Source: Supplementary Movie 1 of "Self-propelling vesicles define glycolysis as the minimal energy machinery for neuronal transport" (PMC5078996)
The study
The authors purify transported vesicles from mouse brain, identify their proteins, and test in cultured neurons and in a cell-free assay whether glycolytic enzymes matter for vesicle movement along microtubules.

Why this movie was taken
It is part of a series in which enzymes of the ATP-producing phase of glycolysis are silenced one by one with siRNA. Embryonic rat cortical neurons express BDNF-mCherry, which labels BDNF-containing secretory vesicles (dark spots on a lighter background here). They grow in microfluidic chambers, and the distal part of the microchannels, which only axons reach, is filmed. Left panel: control siRNA (Si-CTRL). Right panel: siRNA against the glycolytic enzyme GAPDH (Si-GAPDH). Spinning-disk confocal, one image every 0.2 s for about 30 s; the printed clock runs from 0 to 29 s. Scale bar 5 µm. Which end of the frame faces the cell bodies is not stated.

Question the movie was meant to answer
How do BDNF-mCherry vesicles move in axons with control siRNA and in axons with GAPDH siRNA, in either direction?

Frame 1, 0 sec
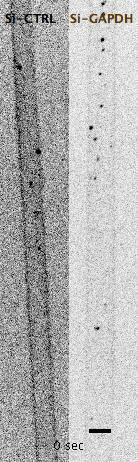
These are distal axons of cortical neurons, the long supply lines along which BDNF, a survival and plasticity factor, travels in secretory vesicles. In axons generally, microtubules point their plus ends toward the tip, so kinesins carry vesicles outward and dynein carries them back to the cell body. Each motor takes roughly 8 nm steps and spends about one ATP per step, so a run of many micrometres needs a steady local supply. Mitochondria are sparse and often stationary, whereas glycolytic enzymes can sit on the vesicles themselves. GAPDH makes NADH and 1,3-bisphosphoglycerate, which phosphoglycerate kinase then uses to make ATP; silencing GAPDH therefore tests whether transport depends on this pathway.

At the start, both axonal fields contain BDNF-mCherry vesicles. The control has a few distinct ones amid a noisy background, while the GAPDH-silenced field has about ten, mostly strung along one stretch in a loose file, as expected for cargo confined to narrow axons. Their presence this far out means BDNF vesicles reached the distal axon despite the siRNA, perhaps before GAPDH fell. One frame cannot separate moving from paused vesicles, and the panels' differing contrast rules out comparing cargo load by brightness.

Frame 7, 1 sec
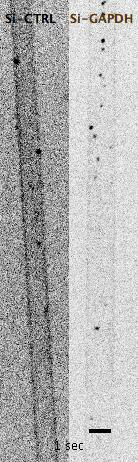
Motors are already carrying several BDNF vesicles along the control axons, and in both directions. The uppermost control vesicle advances a little over 1 µm in about a second, and a fainter one farther along covers roughly 1 µm the same way. A third dim vesicle between the bright stationary one and that farther one shifts about 1 µm the opposite way. Speeds near 1 µm/s fit kinesin- or dynein-driven runs; at 8 nm per step, that is more than a hundred steps per second. Which motor drives which vesicle cannot be told without knowing the axon's orientation.

One bright control vesicle stays put, so pausing is not by itself a sign of silencing. In the GAPDH-silenced axons, most vesicles hold their positions, but a small one beside the brightest creeps about 0.7 µm toward it and another shifts by a few tenths of a micrometre. Mostly parked cargo fits motors starved of ATP, but ordinary pauses or poor track attachment could look the same over one second.

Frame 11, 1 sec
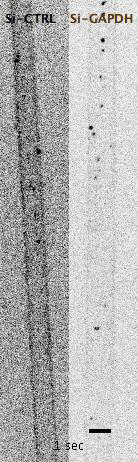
The control vesicles have mostly dropped into a pause, which shows how intermittent axonal transport is even with GAPDH present. The uppermost vesicle, which had just run about 1 µm, now barely advances over roughly 0.8 s, and the bright stationary one still has not moved. The fainter vesicle farther along keeps its direction but covers only about half a micrometre. A motor team can stall this way when it detaches, meets an obstacle or is opposed by motors pulling the other way, without any loss of fuel.

In the GAPDH-silenced axons, two small vesicles creep steadily in opposite directions, each by nearly half a micrometre, while their brighter neighbours hold position. Steady drift suggests that some motors still step, probably on residual GAPDH or on ATP from mitochondria, though a passive contribution cannot be excluded. Over this interval the two conditions look alike, so any transport defect must be judged from longer tracks.

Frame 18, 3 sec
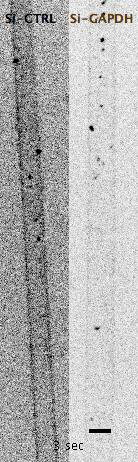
In the control axons, motors reverse one BDNF vesicle and then sustain a processive run. The dim vesicle between the bright stationary one and the farthest one, which had been moving away from the bright one, turns and travels about 2.7 µm back toward it in roughly 1.4 s, near 2 µm/s. One cargo using both directions probably carries kinesin and dynein together. The uppermost vesicle barely moves meanwhile, so engagement is probably set cargo by cargo rather than by the axon's overall ATP level. The farthest vesicle edges over half a micrometre the same way, and a dim one probably shifts a micrometre the opposite way.

In the GAPDH-silenced axons, most vesicles remain parked, but the small one beside the brightest approaches it over about a micrometre until their signals merge, at less than half the control runner's speed. A much fainter vesicle behind them covers about 1.5 µm the same way, near 1 µm/s, so some motors still work. Merging below the resolution limit need not mean fusion; the vesicles may be passing or meeting at a shared obstacle.

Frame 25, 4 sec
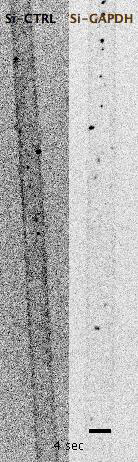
In the control axons, two vesicles are moving persistently at once, both toward the same end, which fits motors working processively with ATP to spare. The runner that had reversed gains another 2 µm or so in about 1.4 s toward the bright stationary vesicle. It speeds up from roughly 1.1 to nearly 2 µm/s, perhaps because more motors engage or opposing drag falls. The farthest vesicle, which had been edging along, now travels about 1 µm steadily. A dim vesicle just ahead of it stays in place, so engagement still varies from cargo to cargo.

In the GAPDH-silenced axons, nearly every distinct vesicle stays parked. The merged pair remains unresolved, making a quick pass less likely; the small one may be slipping by slowly or held there. The exception is the faint vesicle behind them, which runs about 2.5 µm in the same 1.4 s, as fast as the control runner. Motor output therefore looks reduced for most cargoes, yet one can still step at control speed. A few seconds cannot separate energy shortage from vesicles anchored before filming.

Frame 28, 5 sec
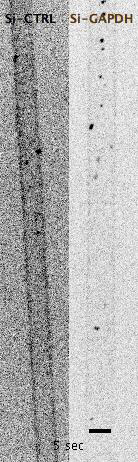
BDNF vesicles in the control axons keep switching between running and pausing independently. The runner nearing the bright stationary vesicle advances another 1 µm or so in 0.6 s, at almost constant spacing between images, which sustains nearly 2 µm/s and fits processive motors without a fuel limit. It is still more than 2 µm short of the parked vesicle, so whether anything there blocks its track is not yet tested. The uppermost vesicle edges roughly half a micrometre the same way, while the farthest one has almost stopped after its run.

In the GAPDH-silenced axons, the separate distinct vesicles remain essentially fixed, but the merged pair changes shape: its long axis swings from across the axon toward along it. The small vesicle is probably sliding past the larger one, pulled by residual motor force, though rotation of one elongated carrier would look similar. The faint vesicle behind them gains another micrometre or so. Parked vesicles alone still cannot distinguish low ATP from anchoring.

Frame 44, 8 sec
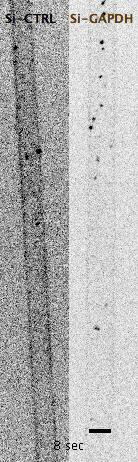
Opposing motors probably compete for the control runner: before reaching the parked vesicle it backs up by roughly 1.5 µm, hesitates, then resumes its original direction and regains nearly 3 µm. Purified dynein and kinesin sharing one vesicle give such runs, pauses and reversals without any regulator (PMC10662051), although an obstacle here could also trigger the switch. The uppermost and farthest control vesicles each advance about 2 µm over roughly three seconds, slower but sustained. As the uppermost leaves, a dim vesicle it had been lying over stays behind, and the bright one remains anchored.

In the GAPDH-silenced axons, the merged pair separates. The larger vesicle holds still while the smaller leaves on the far side, ending nearly 2 µm away. This rules out fusion and a single rotating carrier, and shows a slow pass. Its departure briefly reaches about 0.9 µm/s before it stalls, so residual ATP probably still powers short bursts. The faint vesicle follows, covering nearly 3 µm at a similar pace. With other neighbours parked, anchoring remains possible.

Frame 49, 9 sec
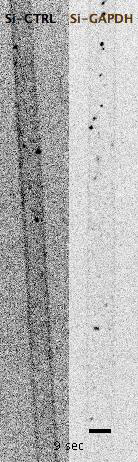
A BDNF vesicle in the control now completes a sustained run. The vesicle that had backed up and hesitated travels about 2.5 µm in one second and passes the bright parked one, with roughly even steps and no slowing as they draw level. One motor type is therefore probably in command again after the reversal. Because the two lie about 3 µm apart across the channel, they are probably on separate microtubules or in different axons, so the parked vesicle was unlikely to have caused the reversal. The farthest vesicle advances about 1 µm the same way, mostly late in the interval, while the uppermost one nearly stops.

In the GAPDH-silenced axons, the small vesicle that passed its neighbour nearly pauses, and the larger of the uppermost labelled pair creeps nearly half a micrometre toward its partner. The faint vesicle continues by about 0.7 µm, while most others hold still. A pause this brief says little about ATP, because control vesicles stop just as abruptly.

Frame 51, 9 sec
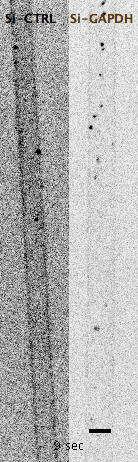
In the GAPDH-silenced axons, motors re-engage on the small vesicle that had passed its larger neighbour. It moves another half micrometre or so the same way in about 0.4 s, in two steps of similar size, while the larger vesicle holds still. That is roughly 1 µm/s, close to its earlier burst, so its brief stop was a pause within a longer journey. At least this cargo can still draw enough ATP for stepping, probably from residual GAPDH or mitochondria. Nearly all the others stay parked.

In the control axons, the uppermost, bright and farthest vesicles are essentially paused. The runner that passed the bright one, now faint against the noise, speeds on by about 1.3 µm in the same 0.4 s, near 3 µm/s. That is at the fast end for a motor-driven run and could include a small position error. Even the best moving distinct silenced vesicle is thus slower than the control runner at this moment.

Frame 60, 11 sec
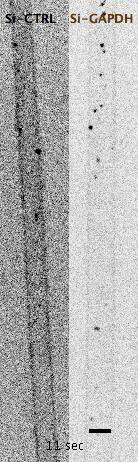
In the control axons, the fast runner covers a further 2.3 µm or so in under a second, then its motors stall and it holds position nearly 5 µm beyond the parked bright vesicle for the remaining second. A stop this abrupt with GAPDH present fits detachment, an obstacle or motor competition better than fuel shortage. The uppermost and farthest vesicles creep about 0.6 and 1 µm the same way. The dim vesicle left behind by the uppermost now moves nearly 2 µm in the opposite direction, so both directions are powered along the same edge of the channel.

In the GAPDH-silenced axons, motors keep hauling the small vesicle that passed its larger neighbour. It adds about 1.3 µm in the same direction, starting near 1 µm/s and slowing as it nears the next vesicle in the file. Slowing could reflect fewer engaged motors, crowding or dwindling ATP. The faint vesicle behind it runs about 3 µm, near 2 µm/s, and closes on the same spot. The larger uppermost vesicle's small partner shifts about half a micrometre the opposite way, while most others remain parked.

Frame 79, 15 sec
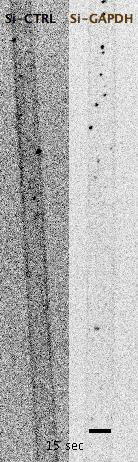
In the control axons, motors give the farthest BDNF vesicle its longest run yet, about 4 µm in roughly 3.5 s at a fairly even pace just over 1 µm/s. The runner that had stalled holds for about two seconds, then restarts the same way and gains about 2.5 µm, so its stop was a pause. The uppermost vesicle advances about 1 µm the same way, while the dim one below it drifts oppositely by over 1 µm, supporting simultaneous bidirectional transport.

In the GAPDH-silenced axons, the small traveller gains another 1.4 µm, mostly early, and nearly stops after drawing level with the next vesicle. That vesicle, until then still, now leaves in the same direction, covering over 2 µm at roughly 1 µm/s before parking again. Its departure coincides with the arrival of the faint fast vesicle, which can no longer be followed separately. Contact may have freed it or drawn it along, although coincidence is possible. Either way, parking can be reversible, so not every stationary vesicle is permanently anchored or out of ATP. Most neighbours remain parked.

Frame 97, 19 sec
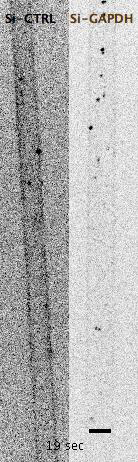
In the control axons, motors keep three BDNF vesicles in processive runs toward the same end. The runner that had restarted is the fastest, covering nearly 6 µm at about 1.8 µm/s before it begins to turn back at the very end. The farthest vesicle adds about 3.5 µm in nearly even steps, just under 1 µm/s, so with its last run it has covered over 7 µm in about seven seconds. The uppermost vesicle, previously slow, speeds up to about 1.5 µm/s before slipping behind the panel label. The dim vesicle that drifted oppositely has almost stopped.

In the GAPDH-silenced axons, the vesicle that had just run over 2 µm is parked again. The small traveller lingers for about two seconds, then creeps about 1 µm, mostly late, toward it. The larger uppermost vesicle creeps roughly 0.7 µm toward its partner, and a faint vesicle far along the axon shifts over 1 µm that same way. The contrast in run length fits reduced motor engagement or endurance after GAPDH loss, although tethering could also restrict these cargoes.

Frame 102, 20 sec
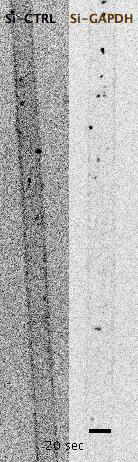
The control runner switches direction: motors carry it back about 2.5 µm toward the bright parked vesicle, against its own long run. It had come within about 3 µm of the dim vesicle that drifted and stopped, which does not move. The reverse leg starts near 3 to 4 µm/s, slows over roughly 0.6 s and then halts. Such a tapering stop suggests motors disengaging or opposing ones pulling back rather than fuel loss, although noise makes the fast start uncertain. The vesicle approaching the bright one from the other side, which started farthest away, slows to a creep of about 0.6 µm. Well beyond it, along one edge of the channel, a faint vesicle runs about 1.6 µm in the favoured direction.

In the GAPDH-silenced axons, the small traveller gains about 0.9 µm in small, steady steps until it is level with its parked neighbour. Its motors are still working processively, probably on residual ATP supply. The other distinct vesicles stay parked, again pointing to fewer engaged cargoes rather than complete motor failure.

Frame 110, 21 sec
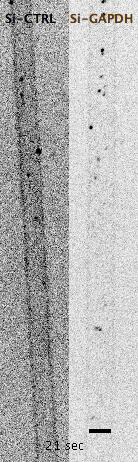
Motors now move at least four BDNF vesicles at once in the control axons, all toward the end favoured by the long runs. Along one edge of the channel, well beyond the bright parked vesicle, the faint one covers about 3.5 µm in about 1.6 s at a fairly even pace. The runner that had turned back and halted reverses again, regaining about 2 µm toward the dim, almost still vesicle. Opposing motors on one cargo probably explain these turns, so its halt was a switch rather than an arrest. The vesicle nearing the bright one picks up to about 0.8 µm/s, and the uppermost one, which slipped behind the label, emerges beyond it.

In the GAPDH-silenced axons, the traveller that drew level with its neighbour passes it and gains about 1 µm, mostly early. The neighbour was therefore no barrier. Far along the axon, beyond the file, very faint vesicles also edge the same way, one of them by about 2 µm. Nearly all the distinct vesicles stay parked, so the difference still lies mainly in how many cargoes engage motors.

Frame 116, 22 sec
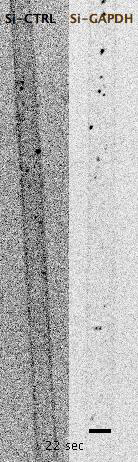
Motors on the control axons keep carrying BDNF vesicles, now with neighbours travelling in opposite directions. The runner gains another 1.5 µm or so, mostly early, while the dim, almost still one creeps about half a micrometre toward it, until they lie close together and both slow. Farther along the channel edge, the faint edge vesicle adds about 2 µm at roughly 2 µm/s. The vesicle nearing the bright parked one continues by about 1 µm, and the uppermost one disappears at the field's edge, probably by leaving it.

In the GAPDH-silenced axons, no distinct vesicle makes a clear run, and the traveller that had just passed its neighbour has stopped. A very faint vesicle far beyond the file probably shifts over 1 µm in the favoured direction. The uppermost pair only becomes more compact, a sub-micrometre shift that tethered motion could also produce. The traveller's stop fits reduced motor endurance or engagement after GAPDH loss, but about one second cannot distinguish this from an ordinary pause.

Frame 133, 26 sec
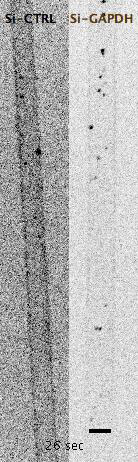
Motors in the control axons carry two BDNF vesicles past each other. The signals of the runner and the dim vesicle overlap for about two seconds, then separate in opposite directions, each moving roughly 2 µm, mostly in the last 1.5 s, and end more than 4 µm apart. Since they had approached from opposite sides, they probably passed after a pause, although a mutual reversal is possible because identity is lost while they overlap. The vesicle nearing the bright parked one creeps about 1.6 µm at roughly 0.5 µm/s, well below its earlier speed, so slow phases also occur with GAPDH present. The faint edge vesicle covers probably 8 µm in the favoured direction, with a slow phase midway.

In the GAPDH-silenced axons, the distinct vesicles make no clear run for over three seconds, and the traveller only shifts back and forth. A faint vesicle, however, emerges at the end of the central file, passes a parked neighbour and covers about 3 µm near 1.1 µm/s. Another faint one far along the axon starts the same way. Motors therefore still drive some cargoes while the brighter ones sit, which low ATP or anchoring could each explain.

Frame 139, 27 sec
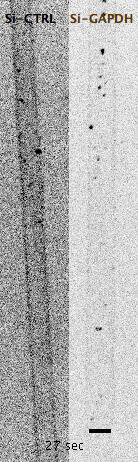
Each of the two control vesicles that had separated stays under one motor direction, opposite to the other's, so both transport directions remain active in these axons. The upper one moves about 1.5 µm in roughly 1.2 s with nearly even steps. Its counterpart covers just under 1 µm, mostly early, then stalls, leaving them about 7 µm apart. The faint edge vesicle, well beyond the bright parked one, runs about 3 µm more in the favoured direction, near 2.5 µm/s, fast for a motor-driven run. The vesicle nearing the bright one only creeps about half a micrometre.

In the GAPDH-silenced axons, the traveller creeps about 0.7 µm toward the next vesicle while its distinct neighbours hold still, so residual stepping probably continues. The faint vesicle that left the file gains another 1.5 µm, over 1 µm/s, and one far along the axon adds about 1 µm. The stronger contrast is therefore not that stepping has failed, but that the readily seen silenced vesicles rarely engage.

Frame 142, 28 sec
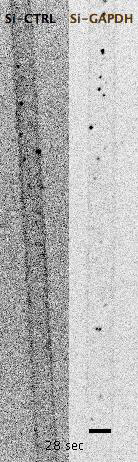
Motors pull the two separated control vesicles farther apart, so opposite transport directions are still powered side by side. Each covers roughly 0.8 µm in about 0.6 s with fairly even steps, near 1.3 µm/s, widening their gap from about 7 to over 8 µm. The counterpart that had stalled resumes in the same direction, so its stall was a brief pause in a longer run rather than a switch of motors or an arrest. The vesicle beside the bright parked one still only creeps by a few tenths of a micrometre, and the faint edge vesicle is hard to follow through the noise.

In the GAPDH-silenced axons, the traveller in the central file now slips back by about 0.4 µm while its distinct neighbours stay parked. A turn this short fits opposing motors or an elastic tether better than steady one-way stepping. The faint vesicle that left the file keeps approaching the uppermost pair, and one far along the axon gains over 1 µm, reaching a parked neighbour. The control still has more sustained motion among its distinct vesicles, but less than a second adds little about why.

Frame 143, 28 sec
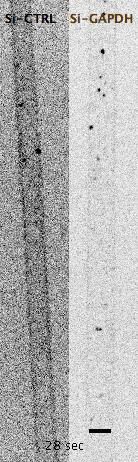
In the control axons, the two BDNF vesicles that had been pulling apart keep going. Each shifts by about 0.2 to 0.3 µm, which over a single 0.2 s step is still near 1 µm/s, and they end almost 9 µm apart. So small a displacement is what an ongoing run gives in this time rather than a pause. The upper one has faded into the noise, so its exact step is uncertain. The vesicle beside the bright parked one hardly advances.

In the GAPDH-silenced axons, the traveller in the central file slips back slightly and its distinct neighbours stay parked. The uppermost pair is compact, a state that tethered motion or close contact could explain, and the faint vesicle that left the file has almost reached it. One step is too short to distinguish low ATP from anchoring.

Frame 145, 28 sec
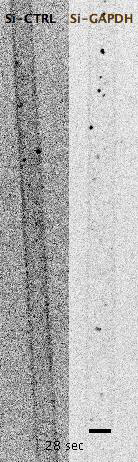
In the control axons, motors keep the upper of the two separating BDNF vesicles running. It advances about 0.6 µm in its usual direction over roughly 0.4 s, near the pace it has held since they separated. Its counterpart moves only about 0.2 µm the other way, so most of the widening, to nearly 10 µm, comes from the upper one. Uneven progress of neighbours on opposite courses again suggests that each cargo's own motors set its pace. The vesicle nearing the bright parked one and the parked one itself hold still.

In the GAPDH-silenced axons, most distinct vesicles in the central file stay in place, while the traveller slips back by no more than about 0.2 µm. The faint vesicle that left the file reaches the uppermost pair and can no longer be told from it, so whether it stops there or passes is unknown. Its arrival shows that motors can still deliver a cargo several micrometres after silencing. The interval is too short to say more about low ATP versus anchoring.

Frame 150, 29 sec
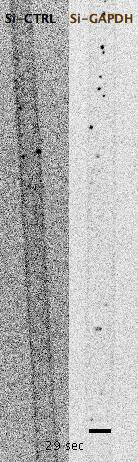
Motors on the control axons advance three BDNF vesicles within about a second. The two that had been pulling apart separate further: the upper one gains about 1 µm and slows at the end, while its counterpart shifts about half a micrometre, mostly early, then halts. The slower long-distance vesicle gains roughly 0.8 µm in its usual direction as the bright vesicle stays parked.

In the GAPDH-silenced axons, motors probably pull the larger uppermost vesicle away from its partner, about 0.9 µm in nearly even steps while the smaller one stays put. This directed separation shows that the pair is not fused. It starts just after the faint moving vesicle reached the pair, so that contact may have set it going, though coincidence is possible. The traveller in the central file creeps about 0.4 µm; the other distinct vesicles stay parked.

Across this clip, distinct silenced vesicles mostly sit, and those that move are usually slower and make shorter runs than the control runner, although a few faint ones exceed 1 µm/s. That fits limited glycolytic ATP, although these two fields alone cannot exclude anchoring.

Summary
Kinesin and dynein carry BDNF vesicles along axonal microtubules, spending roughly one ATP per step. GAPDH silencing tests whether glycolysis supplies it.

In control axons, vesicles switched independently between running, pausing and reversing. One faint runner can be followed throughout: it reversed near 2, 5 and 19 s, passed the bright parked vesicle at about 9 s and ended some 28 µm from its start, often near 1.5–2 µm/s. Another travelled roughly 20 µm, with its best run (11–19 s) near 1 µm/s, and the uppermost left view by about 22 s. A dim vesicle went about 11 µm the opposite way, meeting the runner at about 22 s and separating by 25–26 s. One bright vesicle never moved.

In GAPDH-silenced axons, most distinct vesicles stayed parked. The main exception slowly passed a larger neighbour (3–7 s) and was some 11 µm from its start by the end, averaging 0.4 µm/s with bursts near 1. Another, parked until about 13 s, ran over 2 µm. The larger uppermost vesicle crept toward its partner and partly back. A few faint vesicles did better: one covered about 14 µm (2–13 s) and one about 7 µm (from 23 s), both near 1.3 µm/s.

Motors therefore still worked after silencing, but moved few of the readily seen cargoes, mostly slowly or briefly.

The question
Partly answered. Control BDNF vesicles move both ways, mostly toward one end, at about 0.5–2 µm/s with pauses and reversals. The 5, 9, 11, 19 and 20 s frames follow the runner; 22–28 s shows clear opposite motion. With GAPDH siRNA, most distinct vesicles hold their positions; the best mover averages well below the control runner, motion the other way is slow, and only a few faint vesicles approach control speed. This supports reduced transport. A companion clip of the study also shows few, slow runs after GAPDH silencing, and longer ones when the pyruvate kinase substrate PEP is added. One field per condition, a noisy control that hides faint vesicles, unknown axon orientation and no ATP measurement prevent a direction-specific, quantitative or causal conclusion.

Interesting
1. The brightest control vesicle and a very bright silenced one stay parked throughout. Large cargoes may be anchored, or may be endosomes or degradative organelles rather than transport vesicles. Confidence is high for the parking, low for the cause. Co-imaging LAMP1, Rab7, presynaptic and actin markers would test this.

2. In the silenced axon, faint vesicles run at near-control speed past bright stationary neighbours. Fuel or motor engagement may differ between vesicles, perhaps through residual vesicle-bound GAPDH or lower cargo load. Confidence is moderate for the heterogeneity, low for the explanation. Tracking vesicles with tagged GAPDH and a local ATP sensor, then restoring vesicle-targeted GAPDH, would test it.

3. Two parked silenced vesicles, one in the file (about 13 s) and the larger uppermost one (about 28 s), start moving just as a faint moving vesicle reaches them, in its direction. Contact may release or tow them, perhaps by sharing motors or local ATP, or the timing may be chance. Confidence is high for the timing, low for the mechanism. Many more encounters in two-colour tracking, compared with randomised arrival times, would decide.

